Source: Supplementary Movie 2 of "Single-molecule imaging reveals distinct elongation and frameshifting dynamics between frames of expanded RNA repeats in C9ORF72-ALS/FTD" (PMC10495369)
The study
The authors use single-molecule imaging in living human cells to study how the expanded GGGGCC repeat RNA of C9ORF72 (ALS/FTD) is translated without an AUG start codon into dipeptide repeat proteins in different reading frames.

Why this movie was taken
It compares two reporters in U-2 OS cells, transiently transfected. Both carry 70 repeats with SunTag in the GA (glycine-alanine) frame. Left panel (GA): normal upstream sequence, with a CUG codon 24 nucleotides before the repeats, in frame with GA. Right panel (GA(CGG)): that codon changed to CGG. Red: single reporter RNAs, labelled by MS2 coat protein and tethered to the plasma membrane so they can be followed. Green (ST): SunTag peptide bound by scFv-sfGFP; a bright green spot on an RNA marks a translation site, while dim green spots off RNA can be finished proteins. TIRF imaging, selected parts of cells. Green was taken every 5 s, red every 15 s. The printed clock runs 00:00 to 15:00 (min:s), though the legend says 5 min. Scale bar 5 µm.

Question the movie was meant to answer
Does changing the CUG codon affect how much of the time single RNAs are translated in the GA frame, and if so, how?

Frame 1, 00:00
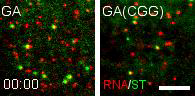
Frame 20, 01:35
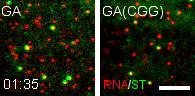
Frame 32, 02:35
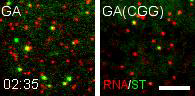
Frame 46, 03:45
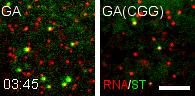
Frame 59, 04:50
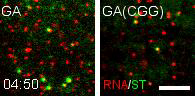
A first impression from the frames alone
A very long-lived class of active sites occurs with and without CUG. Seen: not only the two GA(CGG) sites but also at least the central and lower-left GA sites keep SunTag from 00:00 to 15:00, while other RNAs in the same cells switch within seconds to minutes. The notes stress the long-lived CGG sites and the switching GA sites, but the long class exists in both. Inference: RNAs may fall into a persistent class and a transient class, with the codon affecting entry into activity or class share rather than how long the persistent class lasts. Ribosome stalling, or a subset of RNAs with a different structure or repeat length, could also produce it.

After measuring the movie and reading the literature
Some repeat RNAs stay translated all movie long
At least four RNA spots with the CUG codon and two without it kept their protein-synthesis signal for the whole 15 minutes, but this movie cannot show that they form a separate class, and the paper's own plot has RNAs at 100% of 30 minutes only for the version with CUG.

Do repeat RNAs fall into a long-lived and a short-lived translating class, with CUG changing only entry into the long-lived one? The tests that would decide this, survival curves from many RNAs and harringtonine on this reporter, are not possible with these movies, so the class claim is untested.

The observation holds. Four bright GA sites and two GA(CGG) sites carry SunTag in all 181 frames by two tracking methods, with RNA signal above the 99th percentile of random positions. A fifth GA site is dim and crowded. These are 4 of 11 GA and 2 of 4 CGG active periods that I kept, from one cell region each. The same measurement catches sites that switch off while RNA stays: a GA site at 4.2 min, a CGG site at 1.8 min, and a GA site that fires twice. The two CGG sites dip late and the middle one fades while its background falls.

For GA it repeats in the one comparable movie: in Movie 1 at least three green sites last 30 min across an image jump, two of them firmly on RNA. No other listed movie has CGG.

My one- against two-exponential fit showed no gain for two, but power was 18-58%, the periods were chosen by hand and some short ones were left out, so it does not count against two classes. Simulations show that a continuous spread of initiation rates, or simple on/off switching, gives always-on RNAs without a discrete class.

Several measurements go against my preferred reading of overlapping ribosomes. Persistent sites are no brighter than a site that lost its whole signal in one 5 s step, and two are very flat. A slow, stalled or unreleased chain at some sites is therefore a serious rival. The GA run-off curve keeps a tail near 10%, though GA elongates like a normal sequence there; that reporter starts at AUG.

The paper's Fig. 1f is the larger data set. Over 30 min GA shows a full row at 100%, while 0 of 221 GA(CGG) RNAs is at 100%, the highest near 95%. So two CGG sites lasting 15 min do not show equal lifetimes. The plot gives fractions only, not on-times.

Yan et al. (2016), which I opened, reported the same mix for ordinary mRNAs, including some translated for over an hour and 5-10% stalled. What remains new is two CGG sites in one movie. I score it low: real, expected, and largely in the source figure.

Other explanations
Slow, stalled or unreleased nascent chain at some sites (about 22%). For: flat traces and one-step losses of the whole signal (3 sites with RNA retained); a GA run-off tail near 10% at 20 min in Fig. 4f; Movie 7 spot counts in GA stay at 3-4 late, although I see little green there; 5-10% stalled in Yan et al.. Against: GA elongates like NLuc in Fig. 4h; (49,87) releases and restarts; some persistent sites fluctuate (CV 0.18-0.26). The elongation reporter starts at AUG, so it is only indirect.
Two discrete classes, persistent and transient (about 18%). For: gaps near 85% in GA and about 93-99% in GP in Fig. 1f. Against: continuous models can give an always-on group. The part saying that CUG does not change persistence is weakened by 0 of 221 CGG RNAs at 100%.
Finished protein or aggregate stuck at the RNA (about 6%). For: clipping hides turnover; flat traces. Against: sites move with RNA; one site ramps and drops twice.
Tracking joins or several RNAs in one spot (about 4% for all sites). For: the linker did join two periods once. Against: no missing frame at the persistent sites.
Different repeat length or RNA structure: not testable here.

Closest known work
PMC10495369 (source; opened): Fig. 1f already shows always-on GA RNAs and none at 100% in CGG. It does not name classes or fit dwell times.
PMC4889334 (Yan et al. 2016; passages opened), nearest independent paper: SunTag on membrane-tethered mRNAs; some stay highly translated for over 1 h, others shut down and restart, 5-10% hold stalled ribosomes, about 2% of Emi1 5'UTR_long mRNAs are highly active and this is not stalling; single-ribosome events ramp, plateau and drop abruptly after 6-8 min. Same phenomenon, AUG reporters without repeats.
What is left as new: only that 2 RNAs without CUG stay on for 15 min in one movie, which the 30 min fractions in Fig. 1f allow.
Abstracts only: PMC5764992 (CUG needed, bulk) and PMC13090027 (SunTag modelling).

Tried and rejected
Repeated frames: none. Bleaching as the source of switching: left background nearly stable, right panel dims. Brightness to separate persistent from switching sites: it does not. Automatic tracks on the clock and labels (for example 6,79 and 26,79) left out. The green CGG spot at (128,39) left out: red 39, below the 95th percentile of random positions (50). The unclipped fit crashed at the image edge and was rerun. Movie 1's shared ends at frame 282 are an image jump. Movie 7 late GA counts of 3-4 disagree with what I see in the frames; unresolved, so not used as support. One- against two-exponential fit: run, not reliable, not used as evidence (reasons under best explanation).

